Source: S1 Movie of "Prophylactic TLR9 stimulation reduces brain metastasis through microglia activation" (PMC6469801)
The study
The authors give mice CpG-C, a TLR9 agonist, before tumor cells reach the brain, and test whether it affects brain metastasis and which brain or immune cells are involved.

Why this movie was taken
It is part of the live two-photon imaging of microglia and tumor cells, through a thinned-skull window over the somatosensory cortex. The mice are CX3CR1 GFP/+, so microglia carry GFP (shown white). The tumor cells (red) are tdTomato-labeled D122 mouse Lewis lung carcinoma cells, injected through the carotid artery. The mouse had CpG-C, by the paper's protocol 24 h before the tumor cells; no untreated control is shown. Left panel: day 0 (imaging began 2-4 h after tumor cell injection). Right panel: the same location on day 1. Each field is 200 µm. Orange arrows mark places the authors matched between the two days. The playback is probably a step through imaging depth rather than time, but the paper does not say so; the depth step is not given for this movie.

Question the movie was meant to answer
How do microglia and newly arrived tumor cells relate to each other in the living brain on these two days?

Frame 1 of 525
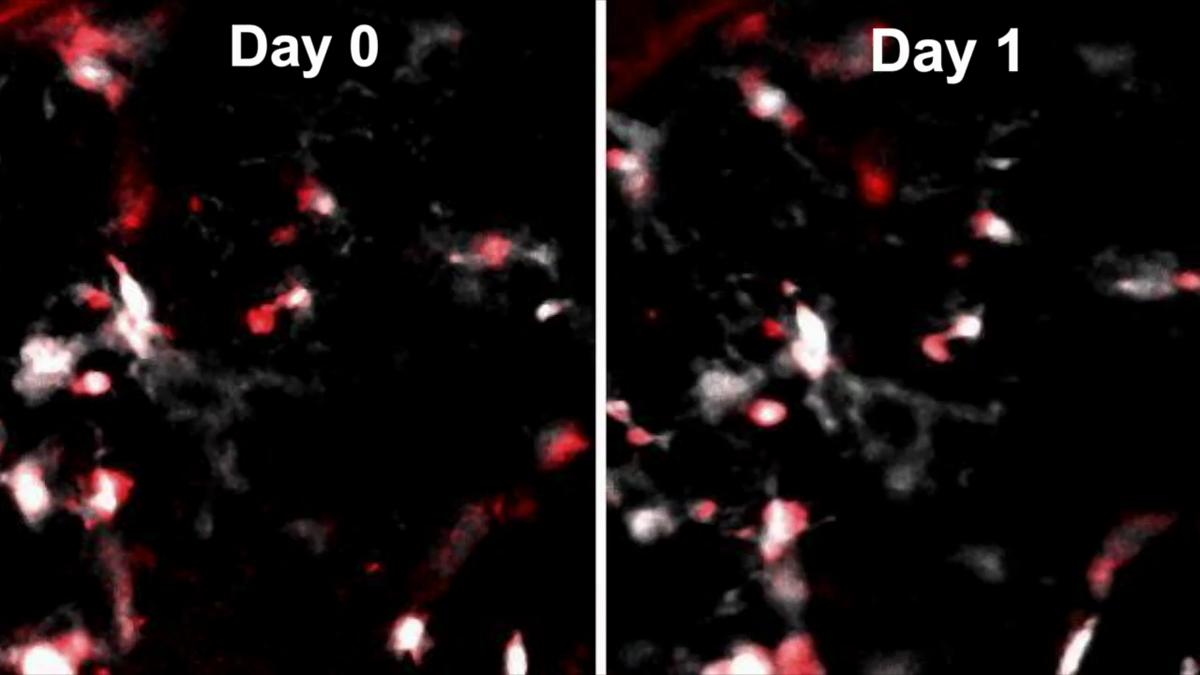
Microglia are the brain's resident phagocytes. In healthy cortex they hold fairly fixed territories and sweep fine processes through the tissue, contacting and clearing debris or foreign cells. Carcinoma cells reaching the brain by the blood generally arrest first inside microvessels, and must survive there and cross the wall to grow beside the vessel (shown for melanoma cells, PMC8804893). CpG-C engages TLR9, an endosomal sensor of microbial-type DNA, and so may have primed microglia before the tumor cells came. The movie asks whether microglia touch, surround or engulf them, and what remains a day later.

Already on day 0, tdTomato tumor material lies against or overlaps GFP-bright cells at many sites, while a dimmer microglia-like cell spreads thick branches nearby. Many tdTomato bodies are only about 3–10 µm across, small for intact carcinoma cells, so some are probably fragments. Elongated tdTomato signal low in the field may mark cells or debris in capillaries. On day 1 several pairings recur, including a bright elongated GFP cell and a tumor body joined to a GFP-positive partner, suggesting lasting association. Not all tumor material recurs: near the elongated cell each day has a GFP-free tdTomato body with no counterpart at the same place on the other day, through loss, arrival, movement or a slightly different depth.

Overlap fits uptake, but also tight contact, superposition in depth or signal spillover. CX3CR1-GFP also labels monocytes and perivascular macrophages, and without an untreated control these contacts cannot be credited to CpG-C.

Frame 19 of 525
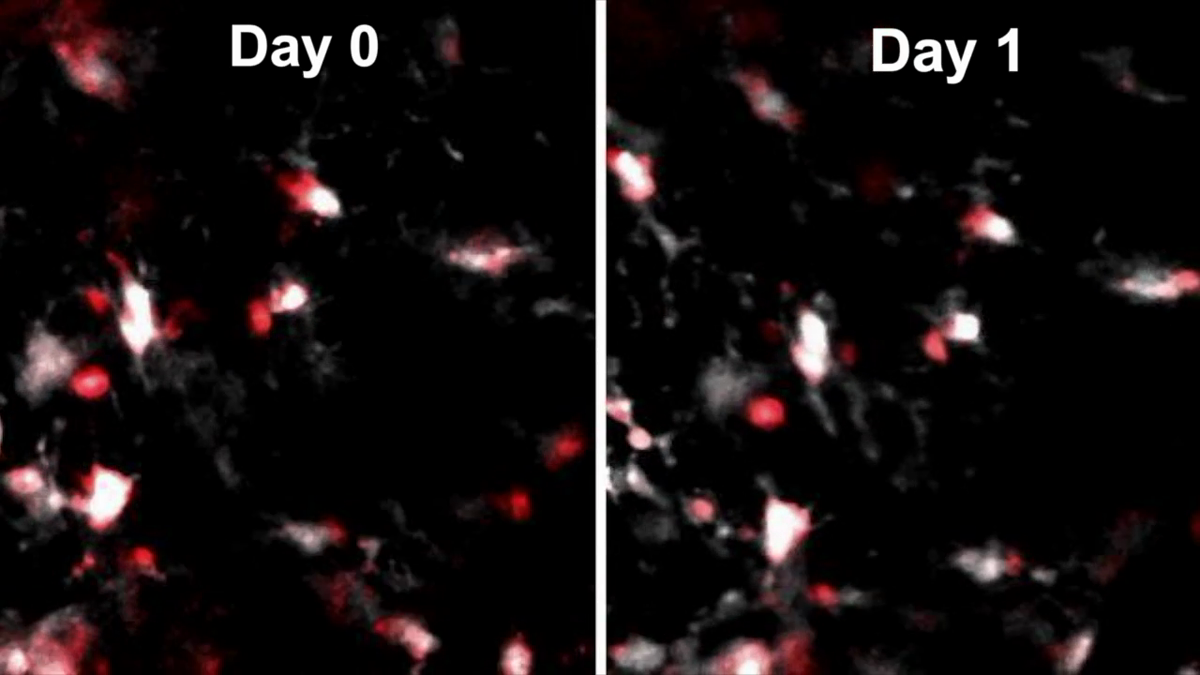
The cells themselves probably did not move: GFP and tdTomato profiles fade or sharpen in place on both days together, as expected when focus passes to a new depth. What this adds is the third dimension of the contacts. The elongated GFP-bright cell keeps its flanking tumor material through successive planes, and the joined GFP–tdTomato pair stays adjacent on both days, so chance superposition becomes less likely for these.

The pairs do not all look alike. The oval tumor body beside the diffuse GFP cell loses most of its whitish center, leaving mainly tdTomato. A microglial process may cap it at the first depth, perhaps an early phagocytic cup, though spillover could look similar. In the joined pair the two signals sit side by side, which suggests contact rather than complete engulfment at this depth. Lower in the field, another GFP cell with tdTomato at one end comes into view on both days, possibly the same lasting pair.

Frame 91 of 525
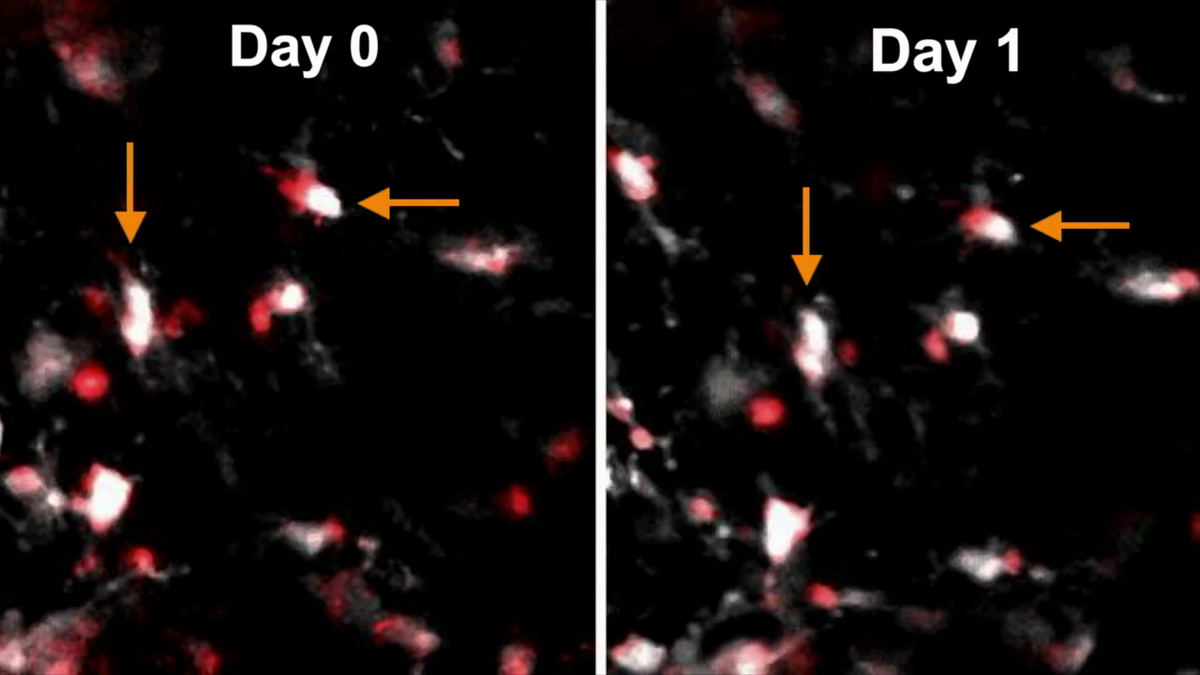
The two pairs the authors now match show microglia-like cells still holding tumor material a day later, with less of it visible. On day 0 the elongated GFP-bright cell has irregular tdTomato pieces on both sides and a strand above. On day 1 a small spot remains on one side with only a faint trace on the other, while tdTomato mixes with GFP in the cell's lower half. The second pair also goes from a ragged tdTomato mass to a smaller, smoother one against its GFP-bright partner.

This is what piecemeal phagocytosis could look like: microglia typically take fragments into phagosomes, which acidify and fuse with lysosomes. tdTomato resists degradation fairly well, so lingering signal need not mean a living tumor cell. Tumor cell death or fragment drift, or slightly different depths on the two days, could also explain the loss.

The cells otherwise barely change, so this probably remains nearly one plane.

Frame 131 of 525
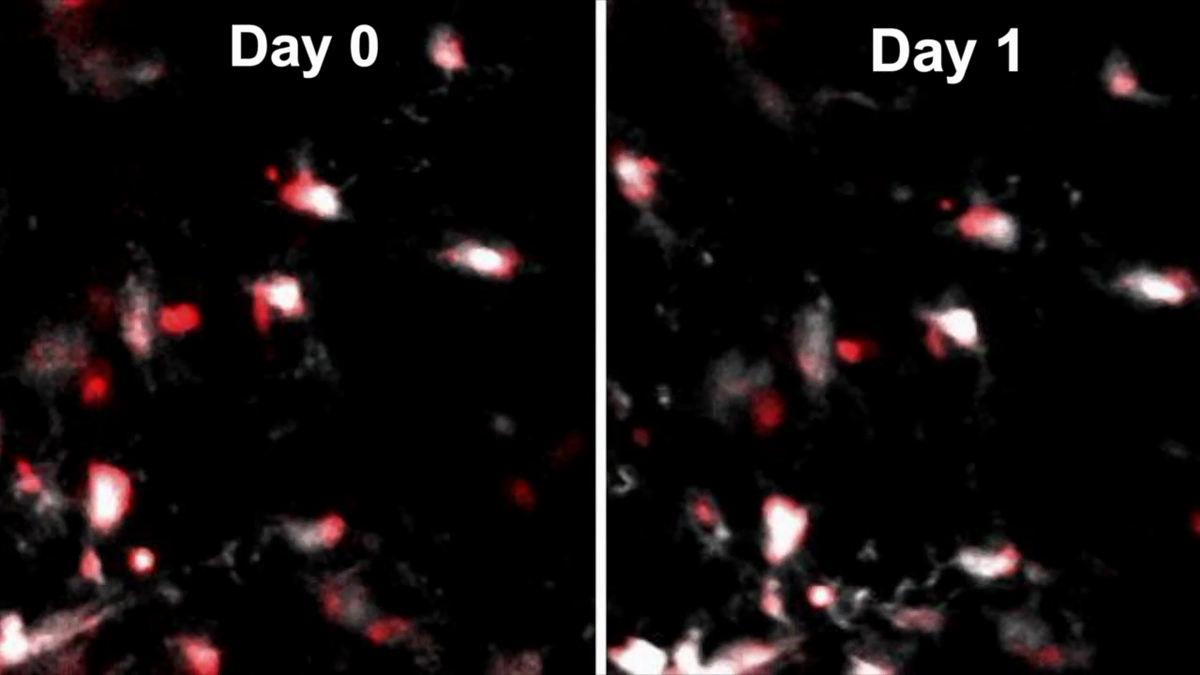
The microglia-like cells and tumor material keep nearly the same arrangement at the next depth on both days, so most of this change is focus moving through fixed contacts. As the elongated GFP cell passes out of focus, the ragged tdTomato pieces on one flank resolve into a single compact body, about 13 µm long on day 0 and smaller on day 1. This weakens my earlier reading of piecemeal removal there: some "fragments" were probably the edge of one body, although its smaller size on day 1 still fits partial loss.

The second matched pair has a tiny tdTomato satellite beside the main mass on both days, perhaps a bleb or fragment that stayed put rather than being cleared. In the unmarked joined pair, GFP now covers more of the tumor body, most clearly on day 1, suggesting partial wrapping. Several bodies have a whitish center with a tdTomato rim, the reverse of a GFP cup around tumor, so overlap alone does not establish engulfment.

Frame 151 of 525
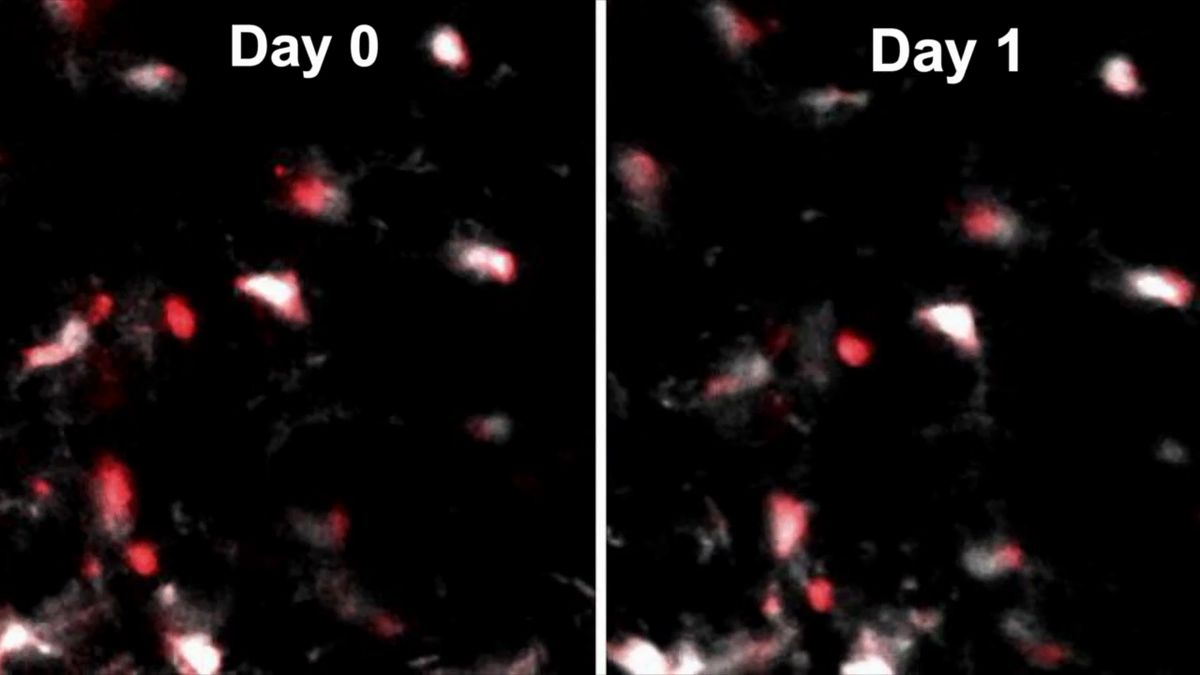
The microglia and tumor bodies still hold their places on both days, and the new depth shows how differently the pairs are built. In the unmarked joined pair, GFP now spans nearly the whole profile, leaving a thin tdTomato edge on day 0 and less on day 1. With the side-by-side view a few planes back, this suggests a microglial body draped over part of a tumor cell. Lower in the field, a small tumor body loses its whitish center on both days while tdTomato stays strong, so any GFP-positive partner probably caps one face. The large body above it does the same on day 0 but still keeps a GFP-overlapped core on day 1, as if day 1 were slightly behind in depth; spillover remains possible.

The compact body beside the fading elongated GFP cell stands clear of strong GFP on both days. It is now only modestly smaller on day 1, by roughly 15% in area, so my suggestion of partial loss there looks weak. Near it, an elongated GFP–tdTomato pair comes into focus, with much less tdTomato on day 1. Clearance or a depth mismatch could explain that.

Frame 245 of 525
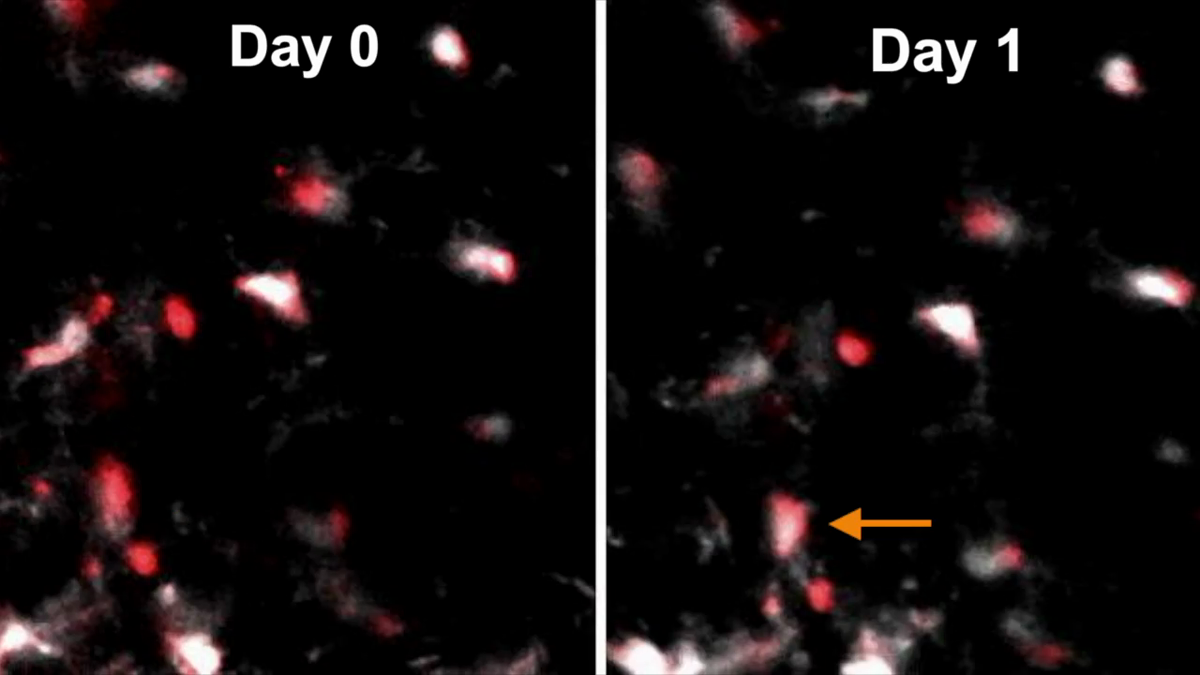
The microglia and tumor cells do not visibly change over this interval: the same plane is held on both days while the authors mark a third match, the large tumor body low in the field.

The contact looks different on the two days. On day 0 this body is elongated, roughly 25 µm long, large enough for an intact carcinoma cell, and mostly tdTomato with faint GFP along its lower part. On day 1 it is somewhat shorter and wedge-shaped, with strong GFP overlap in its core and a thin GFP strand reaching toward the small round tumor body below.

This need not mean that a microglial cell spread over or ingested the tumor cell in between. A few planes back, the day 0 body had the same whitish core and broad upper end, then lost the core as focus moved on. Day 1 therefore probably shows an earlier level of the same GFP-capped body, which is the simplest reading; uptake or spreading remains possible but is not needed. The lasting, bright tdTomato argues against complete clearance by day 1, but does not show that the tumor cell is alive.

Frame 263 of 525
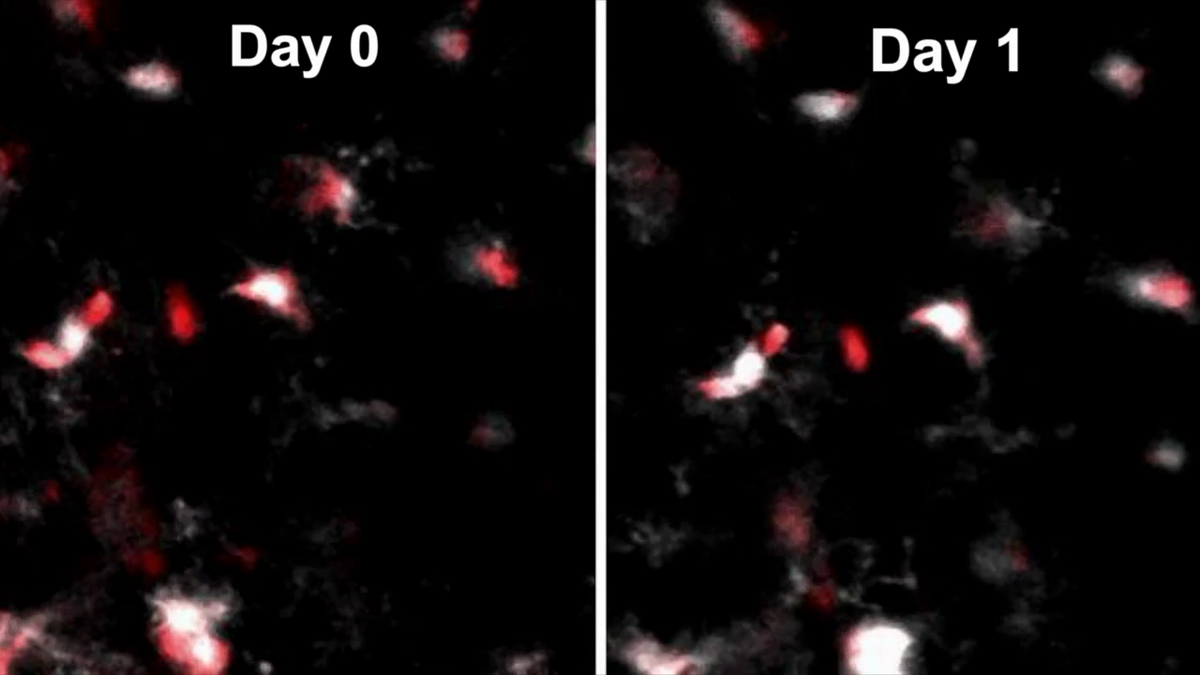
The cells again appear to stay put while focus moves on, and this settles the elongated GFP–tdTomato pair. On day 1 it sharpens into a bright GFP-positive body with tdTomato material at both ends, about 34 µm in all, the same as day 0. Its shorter, weaker appearance on day 1 in the last plane was therefore mostly depth mismatch, not clearance. A microglia-like cell seems to have held this contact for a day, and the end-to-end layout suggests contact or partial wrapping more than full engulfment.

The large tumor body matched last fades on both days, but further on day 0. Day 1 now lags day 0 in depth by about two or three planes, so the extra GFP overlap there is weak evidence for uptake. Beside the small tumor body below it, thin branching GFP processes resolve on day 1, favoring a ramified microglia over a round monocyte there.

The compact body near the elongated pair remains free of strong GFP on both days, so not every tumor body is covered, at least in these planes.

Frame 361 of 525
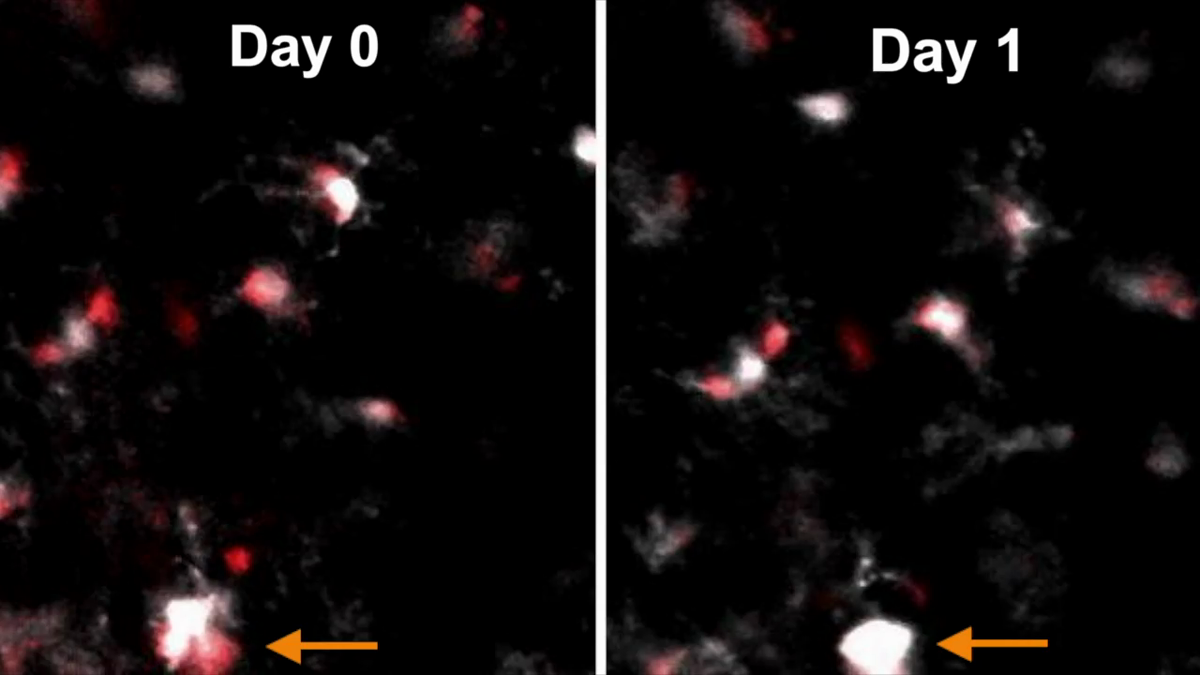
Microglia-like cells remain against tumor material, and the pair now matched is the strongest candidate for uptake so far, though not proof. On day 0 its large GFP-bright cell has a ragged tdTomato mass along its lower side; on day 1 a compact, smooth GFP-bright body shows almost no tdTomato. Engulfment and digestion could do this, but GFP displayed as saturated white can hide tdTomato beneath it, and the day 1 field cuts the cell off about where the mass would lie.

A thin GFP process rises from this cell on both days. On day 1 it arches toward a tdTomato sliver, roughly where a rounder body sat on day 0, perhaps a fragment being contacted.

Higher in the field, at the site of the second matched pair, a ramified microglia with a GFP soma and fine processes resolves, with tdTomato flanking the soma on day 0 and less on day 1. This is a second GFP-bright body in the same column of tissue: the first faded several planes back, while tdTomato ran on between them, most strongly on day 0. The tumor material there is thus probably sandwiched in depth between two microglia, or two parts of one. Most other changes are focus moving before the plane is held, and day 1 lags day 0 by three or four planes, so day-to-day losses remain uncertain.

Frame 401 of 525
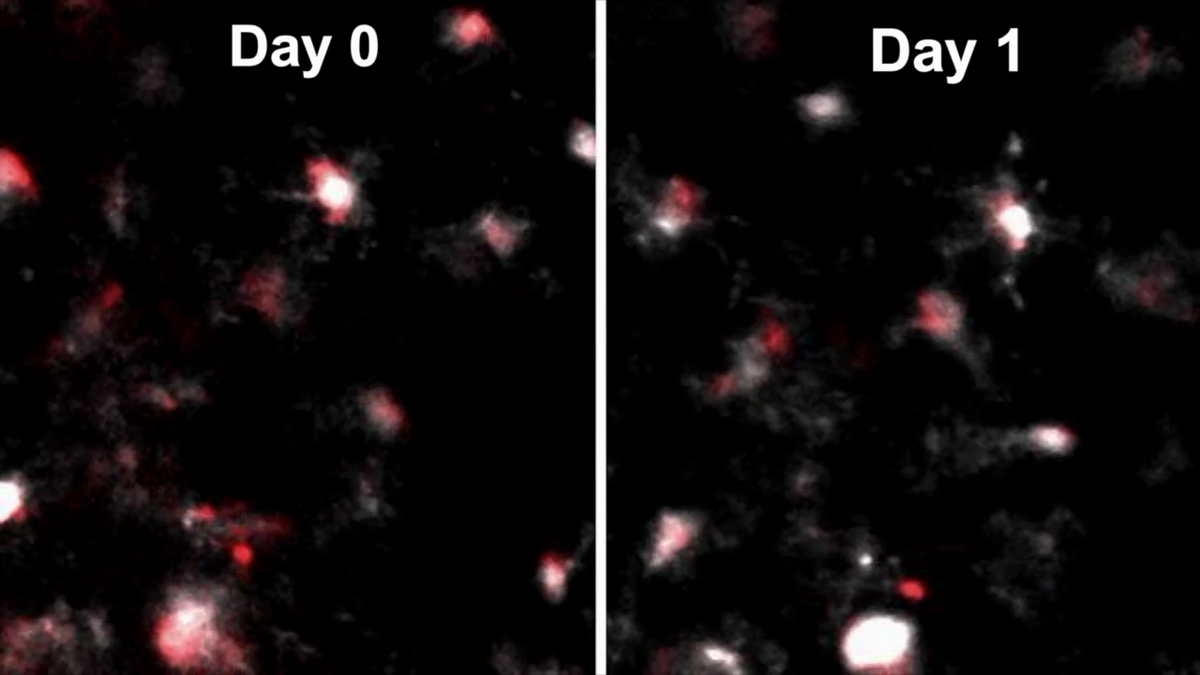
The microglia-like cells have kept their tumor contacts for a day more faithfully than I suggested: as focus moves on, several day 1 pairs come to resemble their day 0 counterparts at the previous depth. The ramified microglia high in the field shows a GFP-bright soma with tdTomato along one flank on day 1, so my report of less tumor material there was mostly depth mismatch. Below it, a faint elongated GFP process sharpens into a bright end edged with tdTomato, again like day 0.

The tdTomato sliver also resolves into a compact body at the matching place, so it was probably the edge of the same small tumor cell or fragment, not a newly contacted piece. The uptake candidate weakens too: a thin tdTomato rim appears under its GFP-bright body on day 1, though the field still cuts off there.

On day 0, a streak of tdTomato with GFP beside it emerges near that compact body, perhaps debris or a cell stretched in a capillary. Lasting contact is better supported here than clearance.

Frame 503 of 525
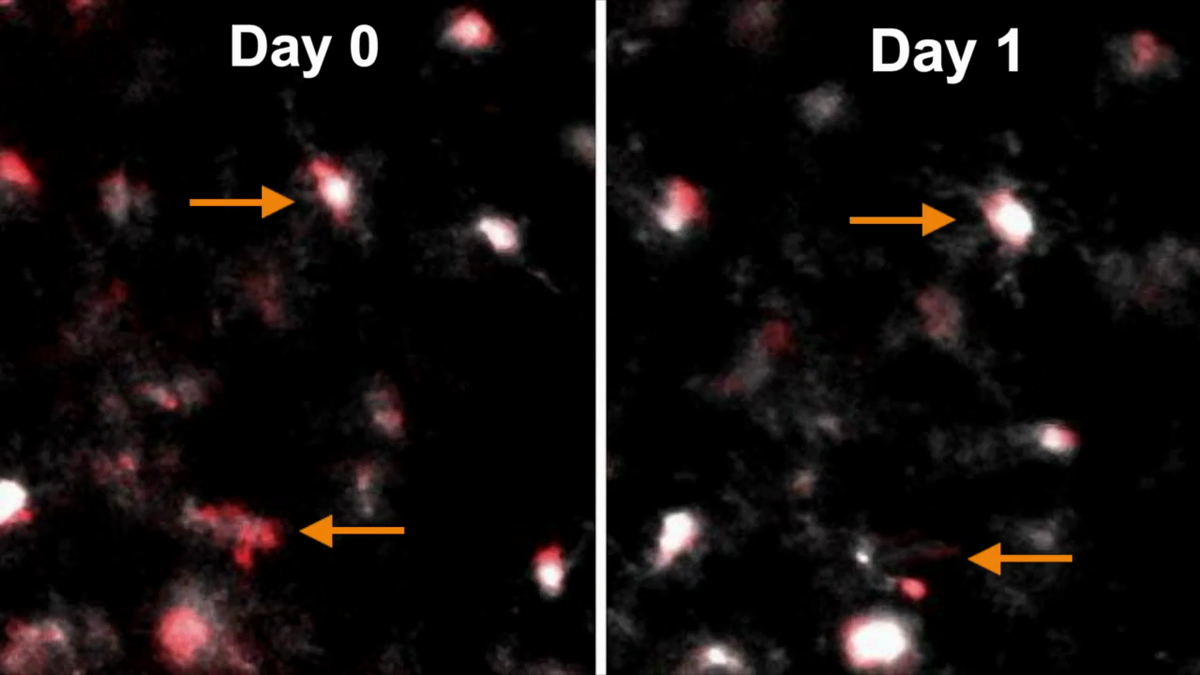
Microglia and tumor material again look more alike across the two days than the newly matched pairs first suggest. The ramified microglia keeps tdTomato against its soma on both days. Its GFP overlaps more of that material on day 1, compatible with wrapping or uptake but also with saturated GFP hiding it.

Lower down, the day 0 streak resolves into an irregular tdTomato mass about 30–35 µm long, whereas day 1 has only a faint strand there. Taken at face value this is the clearest loss so far, and microglial clearance, tumor cell death or washout from a capillary could cause it. But day 1 now trails day 0 by about five or six planes, and at those earlier depths the day 0 material was itself only a thin streak above the compact body, with a GFP-positive spot at one end. Day 1 shows nearly the same arrangement, somewhat fainter, so a depth lag is the more economical reading and partial loss is optional. No engulfment is seen.

While the plane is held, the cells barely change. Without an untreated control, neither the lasting contacts nor any loss can be assigned to CpG-C.

